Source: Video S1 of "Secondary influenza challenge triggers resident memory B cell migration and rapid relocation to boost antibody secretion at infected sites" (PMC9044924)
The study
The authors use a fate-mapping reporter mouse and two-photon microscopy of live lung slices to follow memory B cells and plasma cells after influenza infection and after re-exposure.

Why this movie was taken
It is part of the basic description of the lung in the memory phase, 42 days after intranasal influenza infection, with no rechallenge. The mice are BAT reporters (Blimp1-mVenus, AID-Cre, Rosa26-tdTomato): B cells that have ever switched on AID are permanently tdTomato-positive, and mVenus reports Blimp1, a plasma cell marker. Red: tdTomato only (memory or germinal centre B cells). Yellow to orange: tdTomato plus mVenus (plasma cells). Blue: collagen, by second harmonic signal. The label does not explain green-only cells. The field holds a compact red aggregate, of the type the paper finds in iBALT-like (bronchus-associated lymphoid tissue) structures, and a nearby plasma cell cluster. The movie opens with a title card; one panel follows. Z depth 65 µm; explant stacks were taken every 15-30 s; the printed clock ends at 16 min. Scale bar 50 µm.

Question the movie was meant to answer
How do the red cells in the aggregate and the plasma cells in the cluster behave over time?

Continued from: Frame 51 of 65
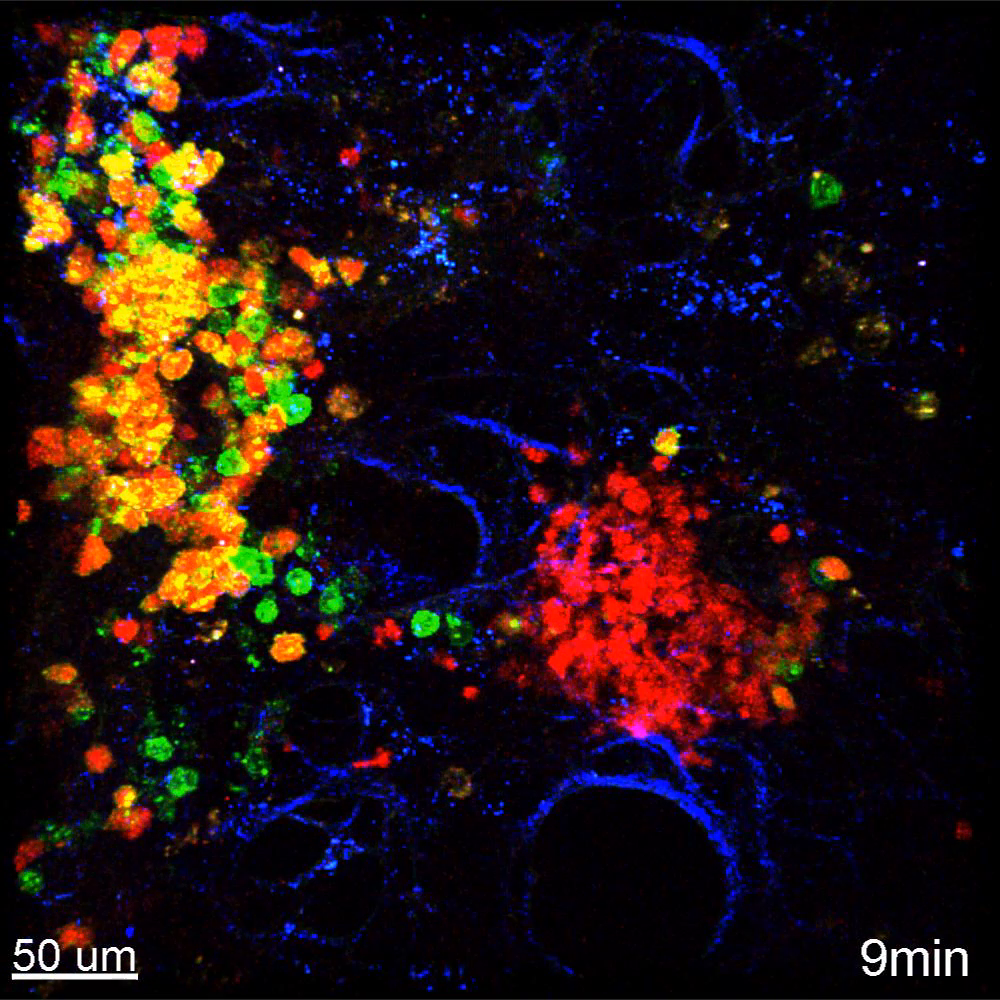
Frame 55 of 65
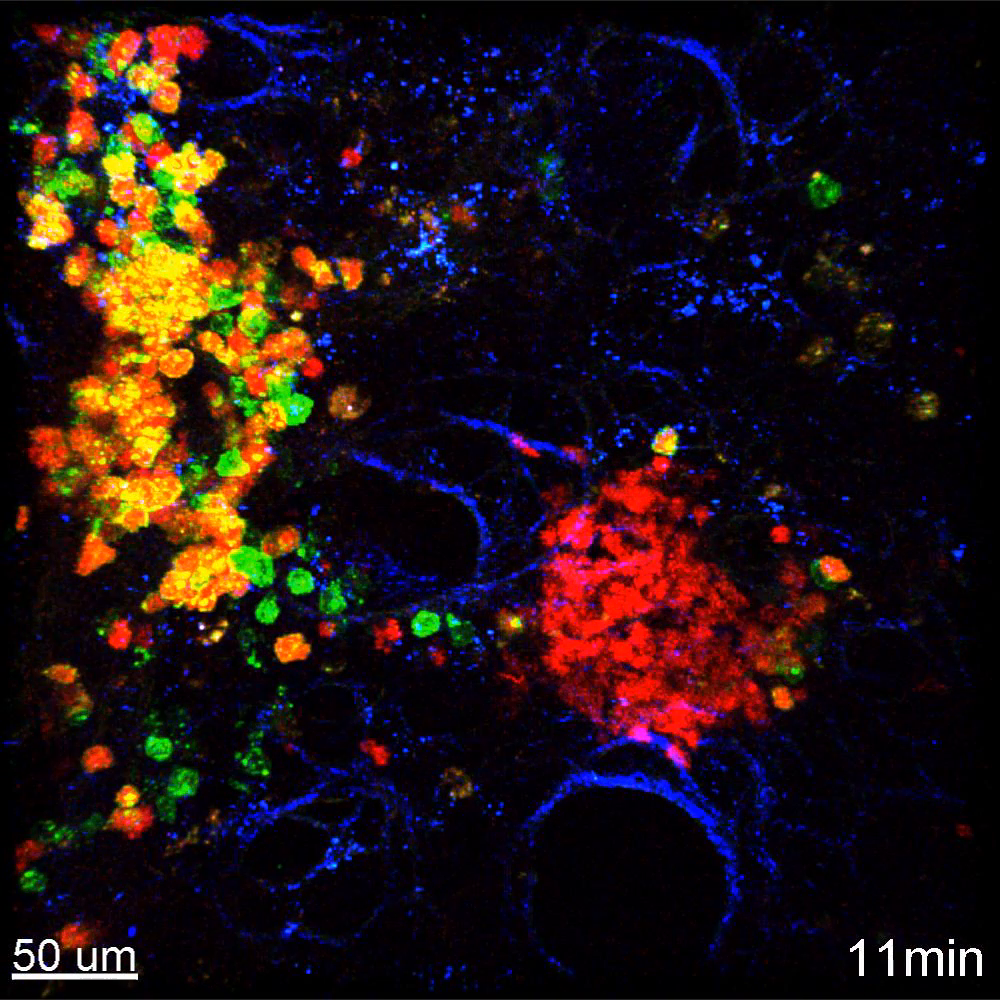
The aggregate's B cells keep exchanging places, and some outside or at its edge now crawl along collagen. The tdTomato-only cell that had detached from the aggregate lengthens against the thick strand and ends up about 5 µm farther along it, moving away from the aggregate. The tip at the large space also settles onto the wall's outer collagen layer by 10 min and stretches along it by 11 min. Fibres or their associated stromal cells probably provide the track; overlap in a thick image does not prove contact.

The lone cell that had advanced draws its tail in by 10 min and gains little more ground, again stop-and-go. Of the two cells that had parted beside the aggregate, one shrinks and vanishes by 10 min while the other dims among the cells of the gap; both more likely leave the imaged depth than die, since no fragments appear. An outer cell facing the smaller space stretches toward the aggregate, then fades, so it may have rejoined it.

Plasma cells in the cluster stay anchored, and the one above the aggregate still has its B cell neighbour.

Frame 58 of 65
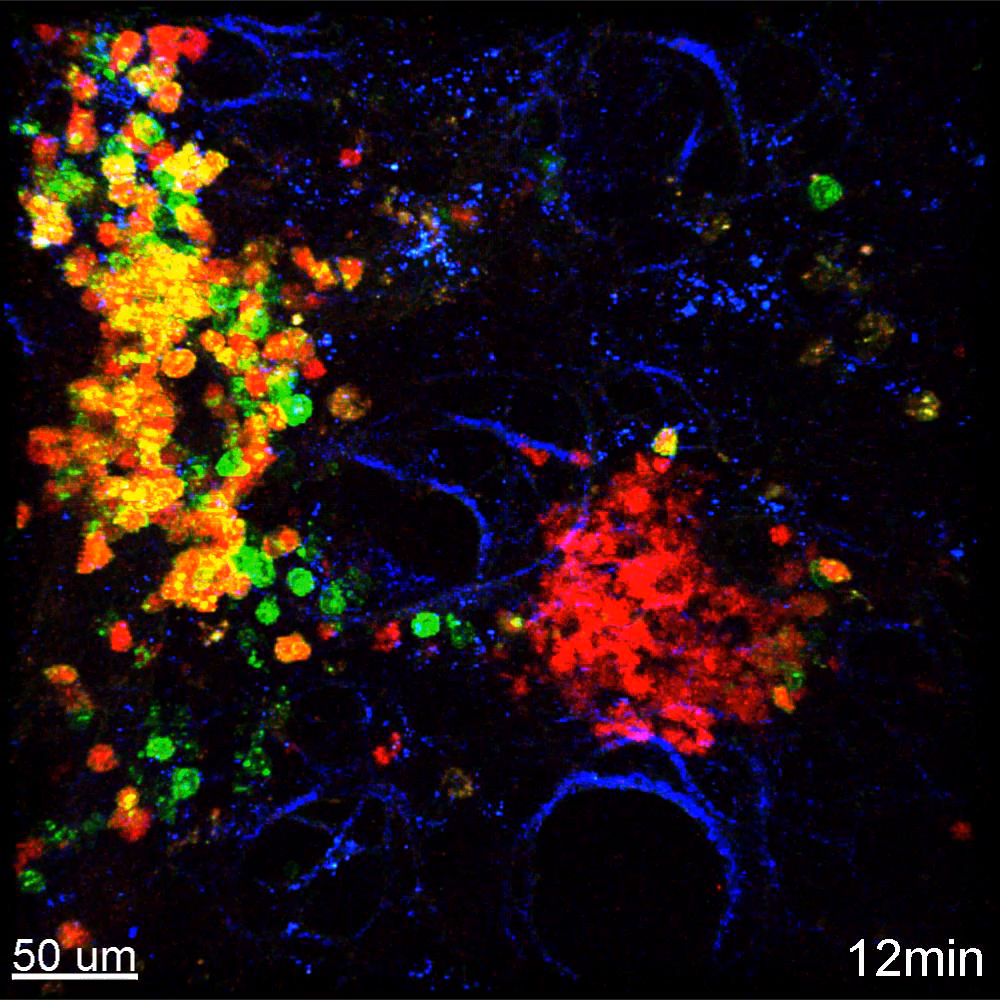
The aggregate's B cells keep exchanging places, and their grip on the large space's wall is reversible. The tip that had stretched along the outer collagen layer lets go by 12 min and rounds back into the aggregate, while other tdTomato-only cells gather along the opposite shoulder of the crest. The wall therefore looks like a surface that B cells repeatedly engage and leave, probably through short-lived adhesion, rather than a one-way exit.

On the thick strand, the B cell that had been creeping away from the aggregate reverses: it moves about 5 µm back along the strand, then bulges off the strand's side. The thin process at the edge facing the gap retracts into a compact body, and the lone cell outside thins into two linked lobes and edges about 4 µm back toward the aggregate. Inside, earlier gaps close and others open as a bright group forms near the centre, though depth shifts may contribute.

Clustered plasma cells remain anchored, and the one above the aggregate still holds its B cell neighbour, so the contrast between the two populations persists.

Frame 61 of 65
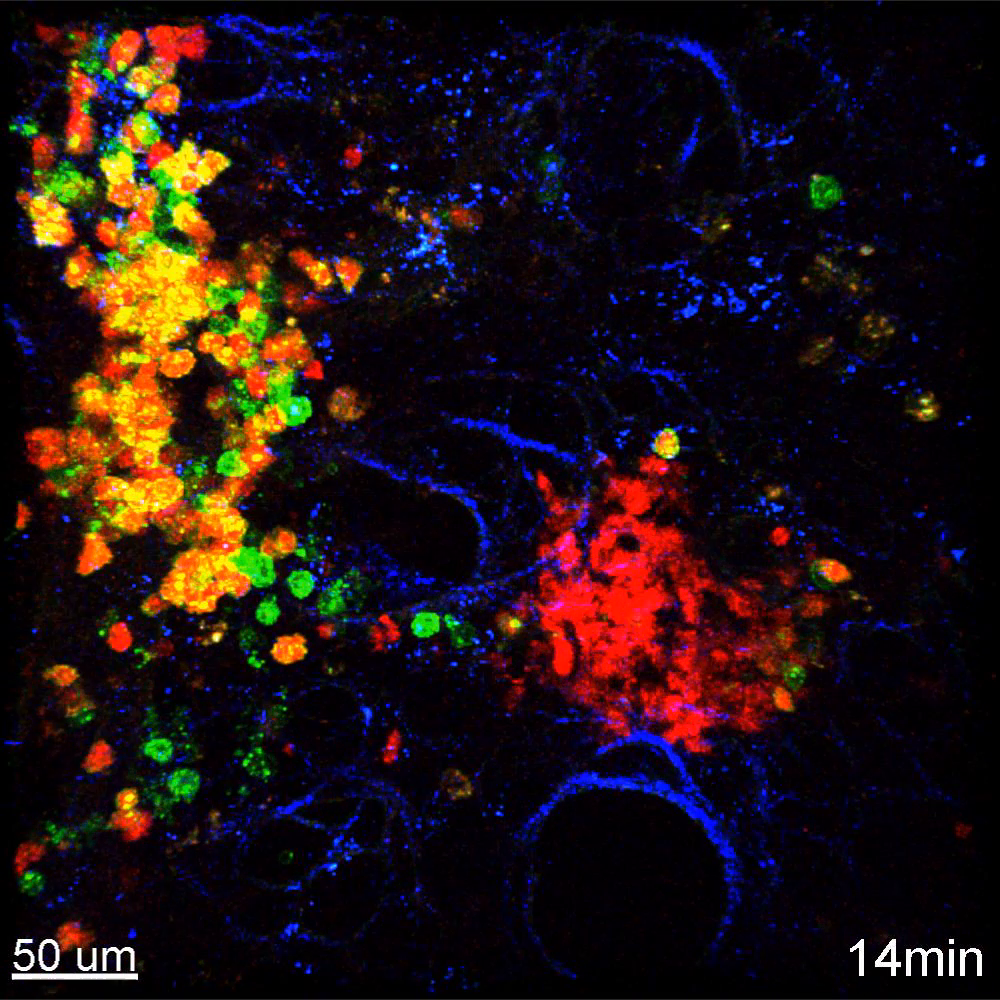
The B cell that detached from the aggregate at about 5 min now leaves its collagen strand and heads back. Having bulged off the strand, it stretches out by 13 min. By 14 min its body lies about 11 µm away along a finer collagen branch, the end nearer the aggregate almost touching its edge. That is roughly 7 µm/min, close to the 7.5 µm/min mean used in models of germinal centre B cells built on lymph node imaging (PMC5165234). The cell had left, lingered on the strand and turned round, so the border allows movement in both directions; chemokine may draw it in, but nothing here reports that.

Over the same time, B cells withdraw from the crest of the large space's wall, leaving only those on its far shoulder, so wall engagement reverses again. Inside, a round gap opens with cells ringed around it, and a long cell separates from its neighbours near the edge facing the gap. The two-lobed cell outside becomes one elongated body, which argues against division.

Most plasma cells stay anchored, though a tdTomato-rich body at the cluster's far end looks longer, or is two cells aligned.

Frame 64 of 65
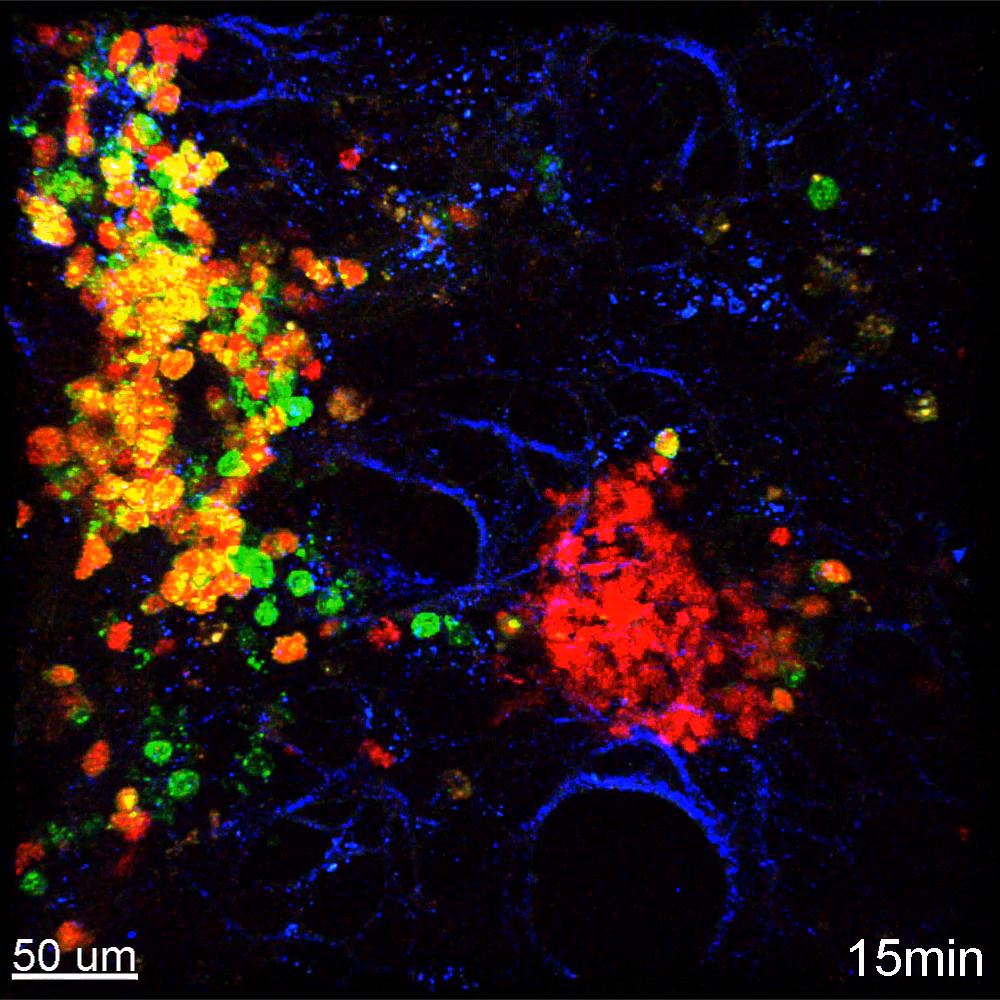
The returning B cell completes a round trip: the tdTomato-only cell that stood on the finer collagen branch shortens in stages between 14 and 15 min. Its outer end draws in by nearly 10 µm and becomes continuous with the aggregate, about ten minutes after it left. The excursion suggests that B cells at this border can step out onto collagen and come back, although this is a single cell and chemokine attraction is a guess.

Inside, the round gap closes within one time step, the long cell near the gap-facing edge is absorbed among its neighbours, and slit-like gaps open in the upper part. The interior looks fuller at 15 min, through closer packing or cells entering from another depth.

The lone B cell outside moves the other way, bunching into lobes and then compacting about 6 µm farther from the aggregate, so the aggregate does not draw in every motile cell. Most plasma cells stay anchored, and the one above the aggregate keeps its B cell neighbour. Across 15 minutes, most B cells crawl within a stable territory while plasma cells mostly hold their sites.

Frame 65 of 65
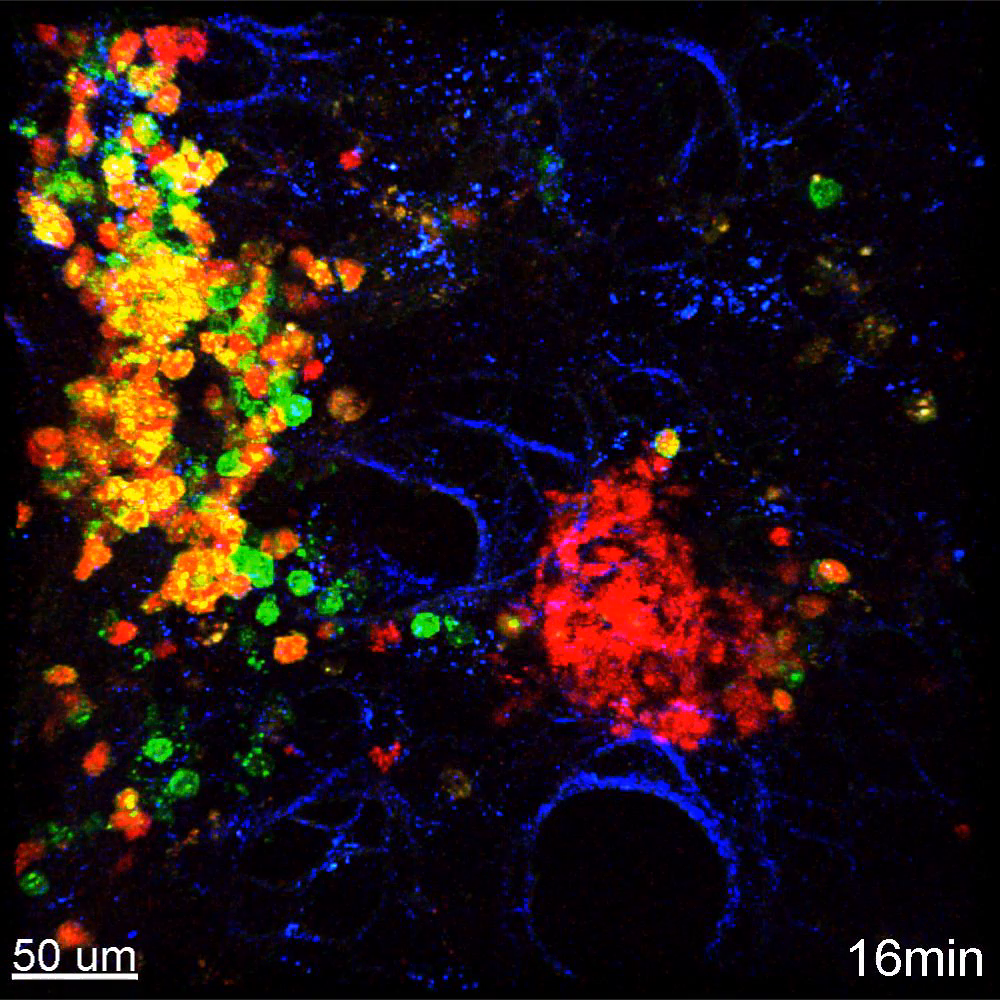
The B cells end the recording still crawling within the aggregate. Between 15 and 16 min the slit-like gaps in its upper part merge into a curved space around one or two tdTomato-only cells, while another B cell stands out as a round body lower down. The collagen strand along the aggregate's edge also becomes clearer, so a slight depth shift may contribute.

The lone B cell outside unfolds from its compact form into a branched shape, shifting only about 2 µm back toward the aggregate. This again suggests actomyosin-driven probing without commitment to a direction. The returned cell has not visibly re-emerged.

Clustered plasma cells remain anchored, and the one above the aggregate keeps its B cell neighbour. The round tdTomato-only cell off the aggregate's flank also ends within about 1 µm of where it began, so a few B cells are as still as the plasma cells. Motile B cells may sample local antigen while settled plasma cells secrete antibody, but neither function is shown. Sixteen minutes also cannot exclude slower plasma cell movement or exchange between the neighbourhoods.

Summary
Six weeks after influenza, this lung keeps AID-fate-mapped B-lineage cells in two neighbourhoods about 90 µm apart. tdTomato-only memory or germinal centre B cells form an aggregate against the collagen wall of a probable airway or vessel. Plasma cells carrying both reporters form a cluster about 250 µm long. Chemokine-producing stroma probably retains the B cells, and survival niches probably anchor the plasma cells, but neither is labelled.

From 0 to 2 min the B cells begin visibly reshuffling. Gaps between them open and close through 16 min while the aggregate's territory barely changes. Its border repeatedly extends and retracts, including along the collagen wall between 7 and 14 min. One B cell detaches from the edge by 5 min, pauses and creeps along a collagen strand until about 11 min, then turns back at about 7 µm/min and merges with the aggregate by 15 min. A lone B cell outside repeatedly changes shape, yet ends within a few micrometres of its 2 min position. Most plasma cells hold their sites throughout, as do a few tdTomato-only cells.

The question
The movie answers the question partly. It clearly shows the contrast: tdTomato-only cells crawl and rearrange inside a stable aggregate, whereas clustered plasma cells stay in place with small shape changes. After 4 min the aggregate's internal pattern bears little resemblance to its starting state (correlation about 0.4), while the cluster's is nearly intact (about 0.9). Frames 37, 47, 58 and 65 (2, 7, 12 and 16 min) show changing gaps and edges in the aggregate beside recognisable, stationary plasma cells. Frames 42 to 64 follow one B cell out of the aggregate and back. The contrast is not absolute: a round tdTomato-only cell off the aggregate's flank moves no more than about 1 µm in 16 min.

The movie does not give individual speeds or paths inside the packed aggregate, where depth shifts may add apparent change. It cannot separate memory from germinal centre B cells, or exclude slow plasma cell migration beyond 16 min; another recording from the study, made after rechallenge, is presented as a rare case of migrating plasma cells.

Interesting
B cells at the aggregate's border repeatedly follow and leave collagen, and one makes a round trip of about ten minutes. Fibres or associated stroma may guide local traffic. I am confident of the excursion and alignment, less so of guidance or of the cell's position once it merges. Photoconverting border cells while labelling fibroblasts, then blocking CXCR5 or integrins, would test this.

The plasma cell above the aggregate stays put with a small B cell beneath it from 0 to 16 min, although other B cells crowd up and withdraw around them. They could share a niche or signal to each other. The lasting proximity is clear; contact is less certain, as is the B cell's identity between 4 and 7 min, when its neighbours merge with it. Higher-resolution 3D tracking, compared with chance encounter times, would help.

mVenus-only cells remain stationary within the cluster and the gap. They may be plasma cells that never recombined the tdTomato locus, or other Blimp1-expressing cells. Their stillness is clear, but their identity is open. Sorting them for CD138, immunoglobulin and T cell markers, then sequencing any antibody genes for mutations, would distinguish these options.

